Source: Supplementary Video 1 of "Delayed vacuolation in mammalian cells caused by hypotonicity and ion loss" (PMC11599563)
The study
The authors keep cultured mammalian cells for hours in diluted (hypotonic) medium or in media with altered ion content, and study watery vacuoles: when they form, what they derive from, and what role ions and volume-regulating channels play.

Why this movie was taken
It is the undiluted-medium control for a companion movie of the same cells in hypotonic medium. The cells are human immortalized C28/I2 chondrocytes, not the LRRC8A knockout used in other movies. Single panel, live transmitted-light imaging with phase-contrast appearance, no fluorescent marker; in positive phase contrast, watery compartments of lower refractive index look bright on a darker background. Nikon Biostation IQ, one image every 3 min; many file frames are repeats. The printed clock runs from 0000 to 1299 min; filming began 20 min after the start of the control condition. A break at about 78 to 84 min is manual refocusing. Scale bar 100 µm.

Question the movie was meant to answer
How do these cells look and behave over about 22 h in normal medium, including their shape, size, movement, edges and any bright inclusions?

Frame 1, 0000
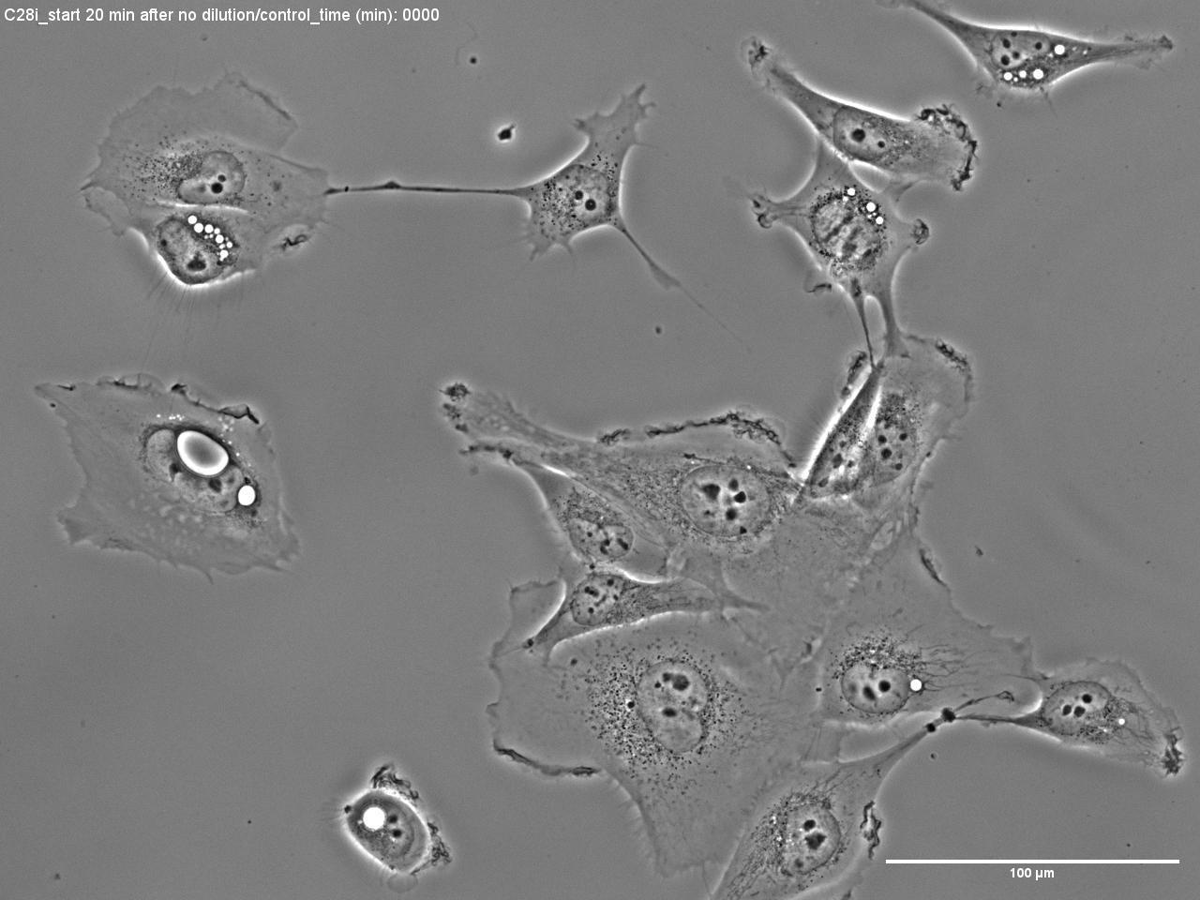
These are human chondrocyte-derived cells growing as a sparse, flat culture on a rigid surface. Each cell balances ion and water fluxes across its membrane to hold its volume, while actin polymerization pushes out its margin and adhesions anchor it. Known responses to hypotonic medium include swelling, then ion and water loss, partly through LRRC8 channels. With no dilution here, the movie sets the baseline for shape, motility and watery compartments.

The cells are well spread and apparently healthy. Many carry dark, folded ruffles along free margins, where actin-driven membrane is probably lifting off the substrate, and several trail thin tails or stay linked by long strands. Most nuclei are in interphase, with dense nucleoli and granules, probably mitochondria, lysosomes or other organelles, gathered around them. One cell above the central cluster lacks round nucleoli and holds irregular, roughly parallel dark bars in a granule-ringed nuclear zone. It is still spread on several arms, so these are more likely condensing chromatin of an early mitosis, or nuclear folds, than chromosomes already separated in anaphase. It carries a few bright vacuoles beside that zone.

Bright round inclusions also sit beside the nuclei of several other cells. One isolated cell has a very large one, about 14 × 19 µm, pressed against its nucleus, plus a smaller one. Their low-index look fits watery vacuoles, so some exist without dilution; their membrane origin cannot be read from phase contrast. Tiny bright dots behind this cell's ruffled edge could be macropinosomes.

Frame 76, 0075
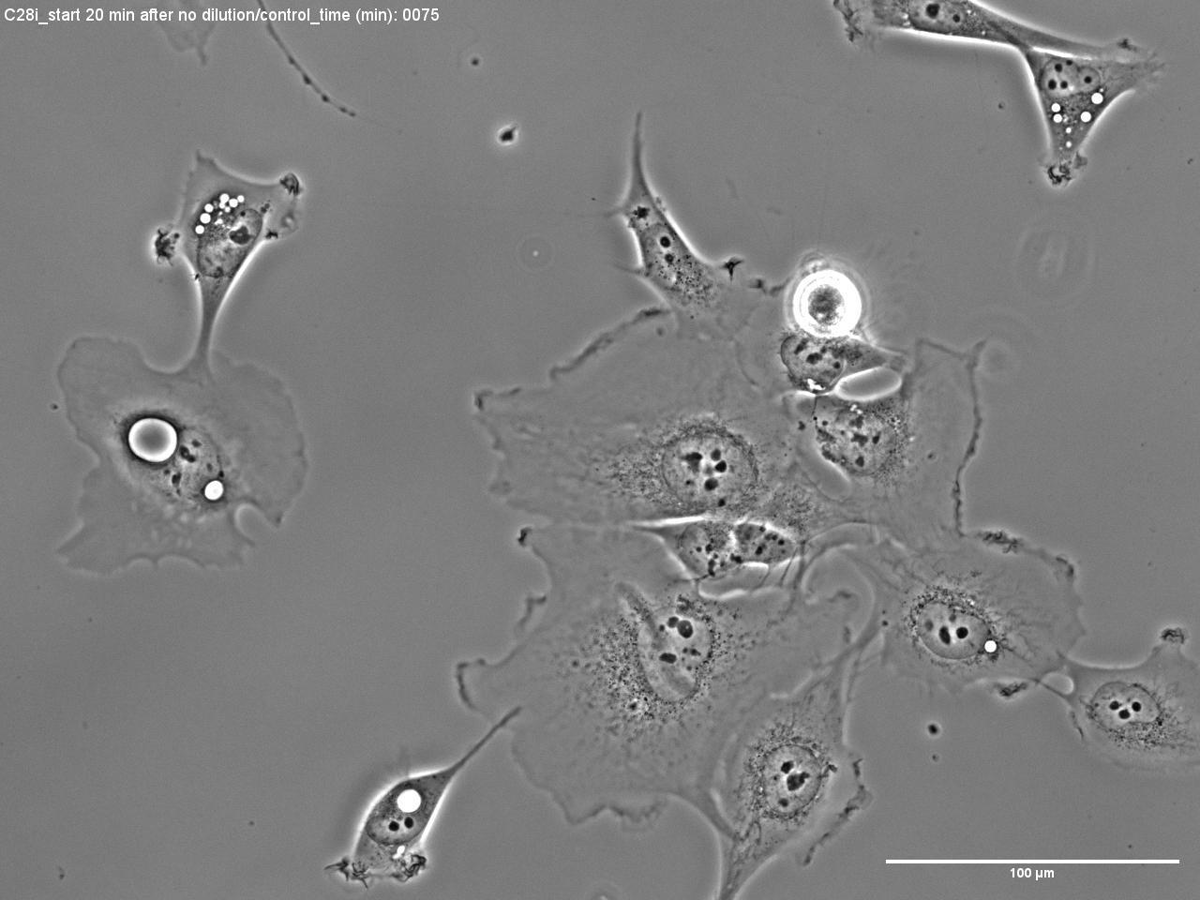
The culture keeps crawling and adhering without any general swelling, and one cell enters mitosis. The cell above the cluster with barred nuclear contents retracts its arms between 18 and 27 min, draws toward the cluster along a remaining strand and is a single refractile sphere by 30 min. Adhesion disassembly and cortical actomyosin tension, with osmotic pressure, probably drive this rounding; it stays an undivided sphere through 75 min, so detachment through injury is not yet excluded. Its vacuoles remain visible beside the nuclear zone until the halo hides them.

Elsewhere, the vacuole-bearing cell of the linked pair pulls away from its partner and attaches by a tail to the cell with the giant vacuole. The strand joining the partner to the stellate cell parts between 39 and 51 min, and the stellate cell then reaches the cluster, its pull apparently released.

Vacuoles travel with their cells. The giant one turns from oval to nearly round while its outline stays near 190–205 µm², suggesting relaxed cytoplasmic squeezing rather than clear water gain. The tiny dots behind the same cell's ruffle fade within about 9 min, as short-lived macropinosomes would, whereas the two large vacuoles persist.

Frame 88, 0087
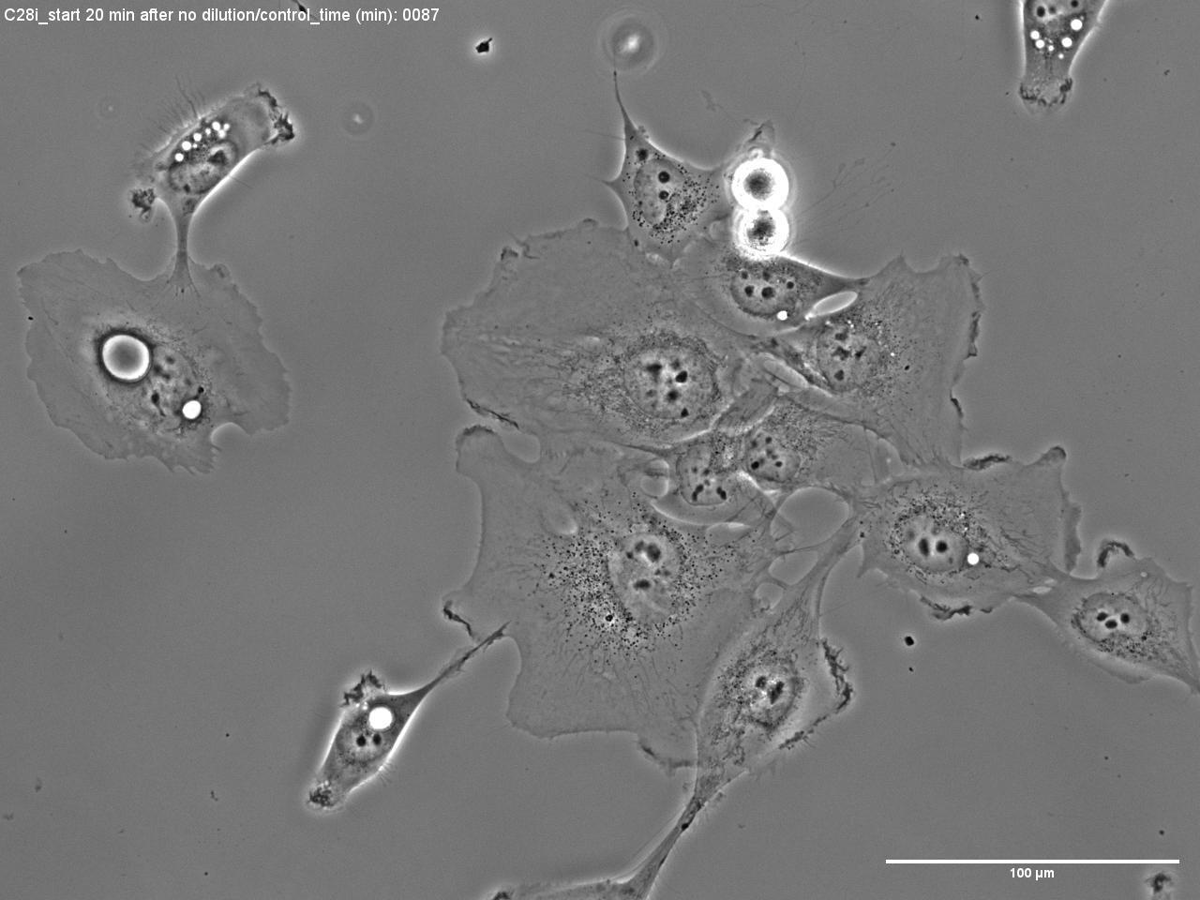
The rounded cell has completed at least the main ingression of cytokinesis: one refractile sphere has become two touching, smaller ones. This confirms that its rounding was mitotic and argues against injury. Division came roughly 45 to 57 min after it first became fully round. In animal cells, spindle signals activate RhoA at the equator, where an actomyosin ring pinches the cell. Chromosome separation and the furrow's closure fell in the unrecorded gap, and a thin midbody bridge may still join the daughters.

In the cluster's center, two closely apposed nuclei lie in cytoplasm that has flattened and spread, losing most of its bright edges, probably as actin protrusion and new adhesions widen it. The cell tethered to the giant-vacuole cell narrows and leaves fine retraction fibers along one side.

Existing vacuoles persist, the giant one at similar size, with no general swelling. The sharper granules and shared displacement of the cells follow refocusing, so neither shows new organelles or collective migration.

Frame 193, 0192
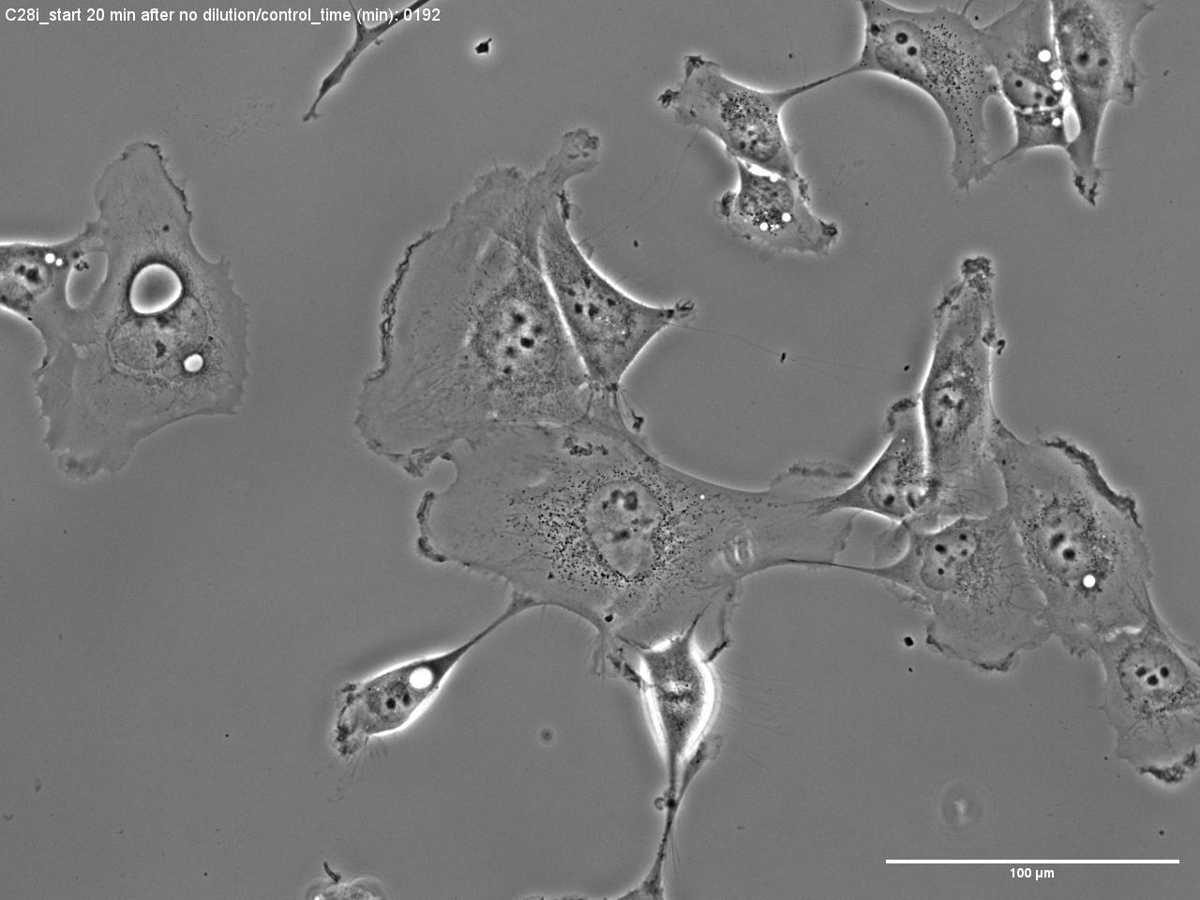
The daughters return to interphase adhesion quickly. Within 18 min both have flattened against each other, probably as cortical tension falls and adhesions and actin protrusions re-form. By 192 min they have crawled off the cluster still side by side, one tethered to the stellate cell that has moved away. The lower daughter already shows several bright vacuoles as its halo clears at 93–96 min, the upper few. Their mother carried several before it rounded, so unequal inheritance is likely, though the mitotic halo leaves some room for new formation.

The cluster itself comes apart. A gap opens by 105 min and widens, and the cell bridge across its outer side parts at about 132 min, leaving a fine strand. The smooth, concave margins suggest contractile tension overcoming weak cell–cell contacts. The two apposed central nuclei belong to separate cells, which move apart.

A second mitosis is under way. The elongated lower cell thickens and narrows after 177 min, leaving retraction fibers, and by 189–192 min a dark bar crosses its middle where nucleoli stood before. That fits chromosomes aligned on a metaphase plate, in a cell that has not fully rounded. The giant vacuole deforms as its host reshapes, without clear growth.

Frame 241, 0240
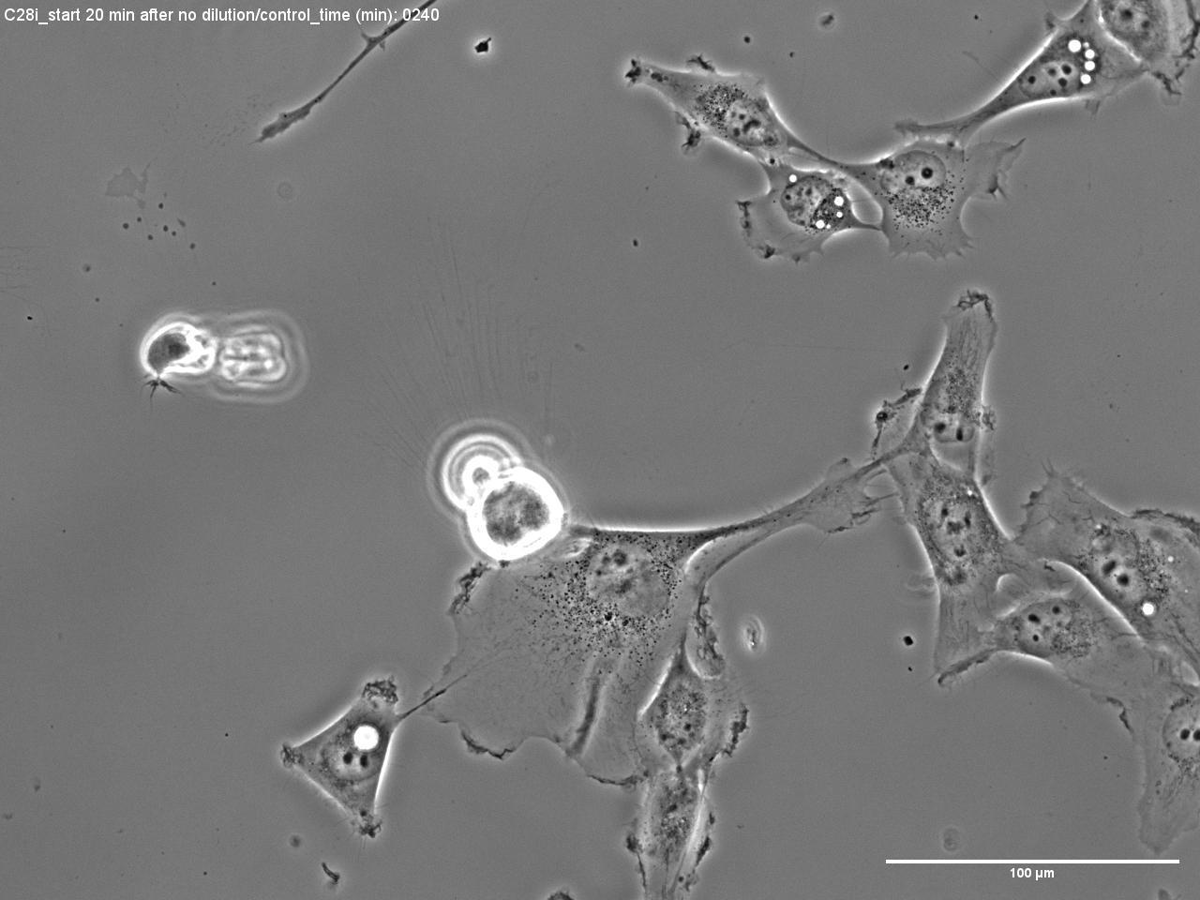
Division and loss of adhesion now dominate this undiluted culture. The elongated lower cell keeps its dark metaphase bar through 198 min, loses it by 201 and is two-lobed by 204, dividing without ever becoming a full sphere. Its daughters have flattened and ruffled by 240 min.

The giant-vacuole cell rounds within about 6 min, shrinking its spread area by 201 min and becoming a sphere held by short adhesion remnants by 204 min. Both its vacuoles stay visible inside, so a large watery compartment does not prevent rounding. The giant one becomes round and its outline falls from about 180 to 140 µm² between 198 and 201 min; relief from flattening explains this better than sudden water loss. By 237 min two joined bodies replace the sphere, probably daughters in cytokinesis, one lifted out of focus; which inherits the giant vacuole is unclear.

The broad flat cell and its partner, which had wrapped around its upper edge, round up between 231 and 240 min and recoil together, leaving long retraction fibers. The broad cell still showed nucleoli at 231 min, so contractile detachment is as plausible as mitosis; injury is not excluded.

Other vacuoles persist, and the cells that stay spread show no general swelling.

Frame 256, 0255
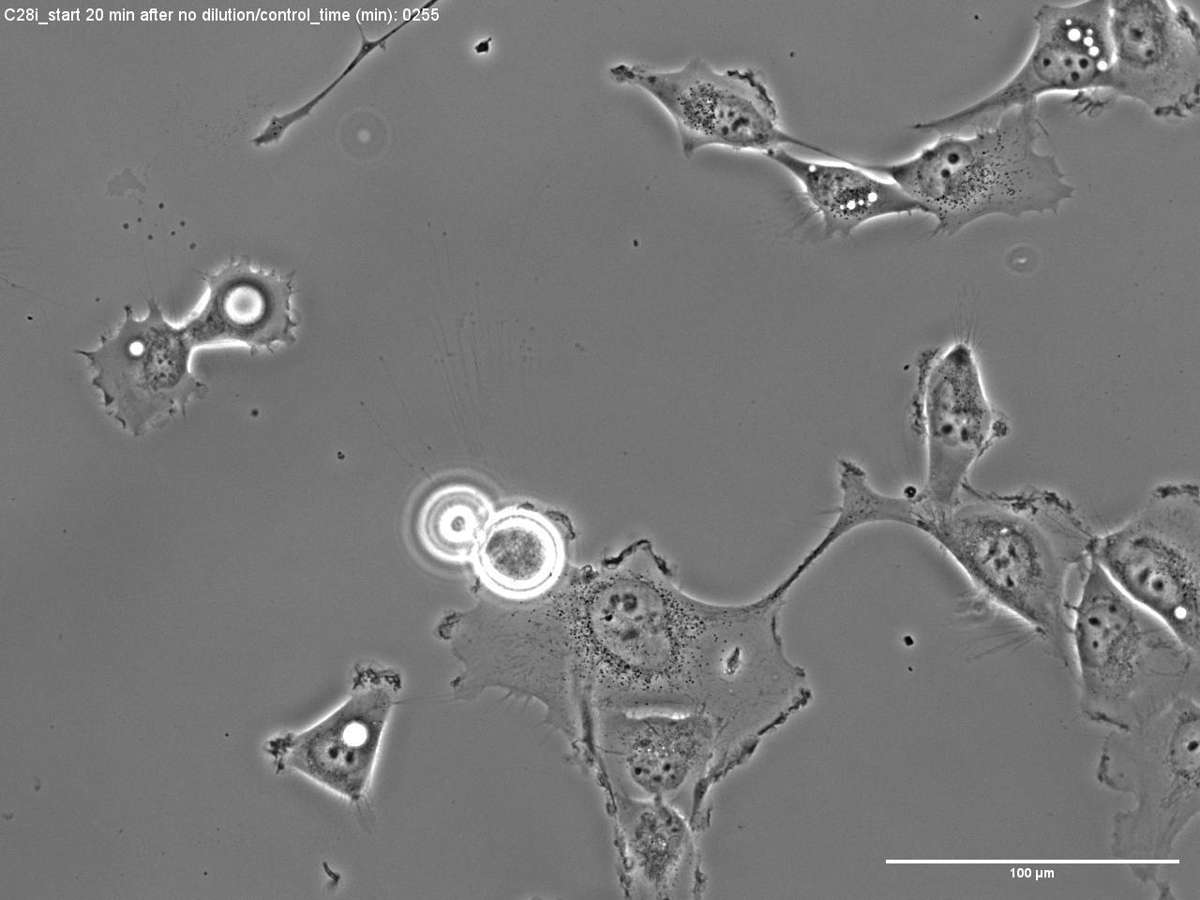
The giant-vacuole cell has divided, and its two watery compartments have gone to different daughters. The two bodies stay rounded until 246 min, then flatten quickly: spiky margins appear by 249–252 min and both have thin, spread edges by 255 min, still joined by a narrow neck. Falling cortical tension and renewed actin protrusion and adhesion probably drive this. One daughter carries the giant vacuole; the other has the much smaller one, which the mother already carried before and during rounding, so it was most likely inherited whole. Such a large organelle evidently cannot be shared evenly, yet it does not block division or respreading. The giant vacuole's outline, about 13 µm across, is smaller than in the spread mother; a less flattened host could account for this without water loss.

The two other rounded cells remain undivided spheres, so mitosis and detachment both stay open. The large flat cell beside them extends a ruffled lamella on its opposite side, while its arm toward the neighboring group thins. In that group, the uppermost cell drops its tip about 20 µm within 3 min, leaving retraction fibers, consistent with sudden adhesion release.

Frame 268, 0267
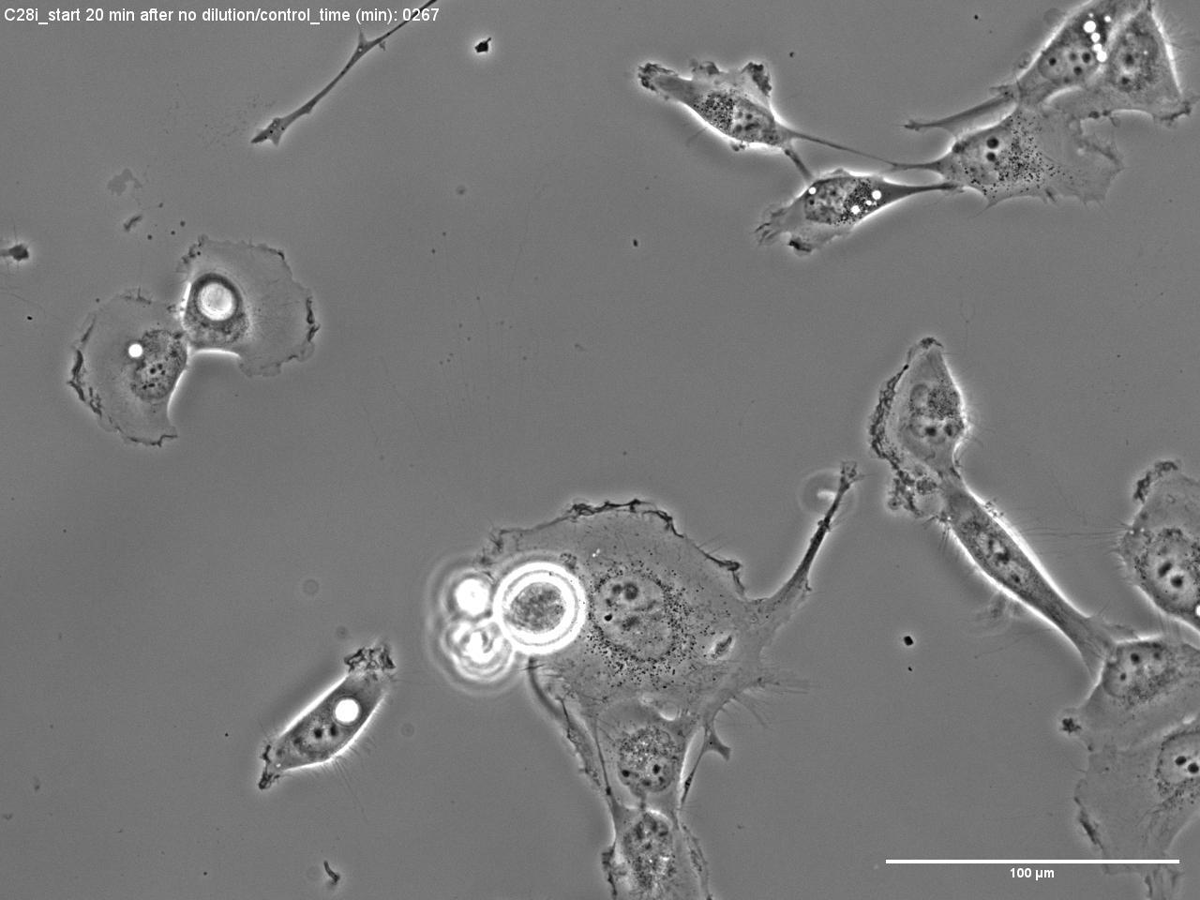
The smaller of the two rounded cells now appears to divide. It is a single sphere until about 258 min, turns irregular at 261 and two-lobed at 264, and is two small bodies by 267, 27 to 36 min after rounding. That favors mitosis over simple detachment, although it sits above focus and blebbing or fragmentation of a dying cell is not fully excluded. Its larger neighbor remains an undivided sphere.

The giant-vacuole daughters complete their respreading, replacing spiky margins with broad, ruffled lamellae on their outer sides. This probably reflects branched actin growth directed away from their contact. The vacuole persists without clear enlargement.

The large flat cell withdraws the lamella beneath the spheres while advancing a ruffled edge above its nucleus. The spheres move with this reorganization, mostly after 264 min. Its arm loses the neighboring group by 264 min, and the released neighbor narrows into a spindle as that group opens up, consistent with contractile tension breaking weak contacts.

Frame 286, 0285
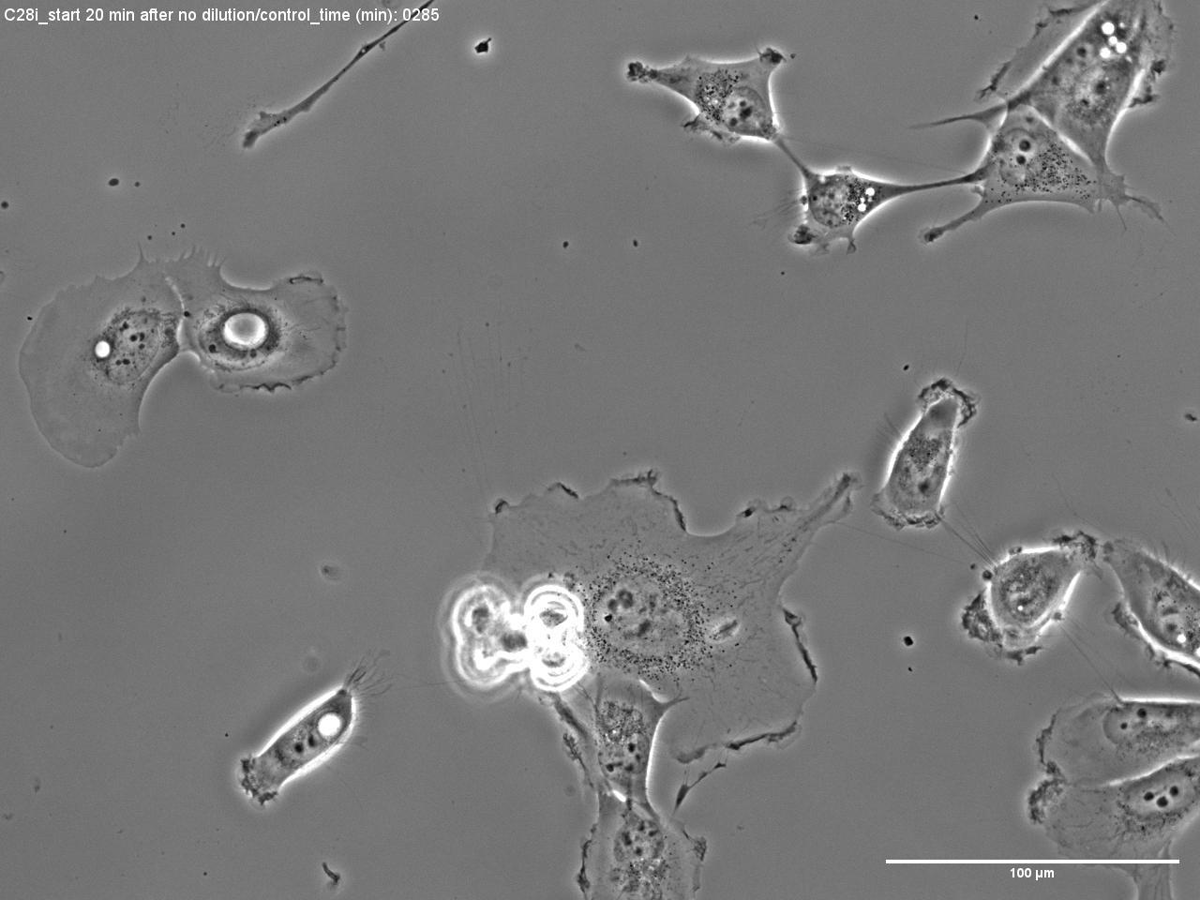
The larger rounded cell enters cytokinesis, resolving the question left open earlier in favor of mitosis rather than simple detachment. It stays one sphere through 279 min, shows three dark lobes at 282 and is deeply cleaved by 285, about 42 to 54 min after rounding, consistent with rapid actomyosin-ring constriction. At 285 two of the lobes lie next to the large flat cell's nucleus, while the third dark mass sits between them and the smaller pair. Three lobes arising from one sphere favor a tripolar division, although a bleb or overlap is not excluded.

The large flat cell spreads a ruffled lamella along its side facing away from the spheres. Among the giant-vacuole daughters, the one with the small vacuole advances a broad, smooth lamella outward, while the giant vacuole becomes oval without clear growth.

The spindle cell frees its lower end by about 279 min, shortens into a compact ruffling cell and parts from its upper partner by 282, leaving fine fibers, probably as stored tension is released. The isolated vacuole-bearing cell withdraws its ruffled upper end by 285, perhaps reversing polarity. No general swelling appears.

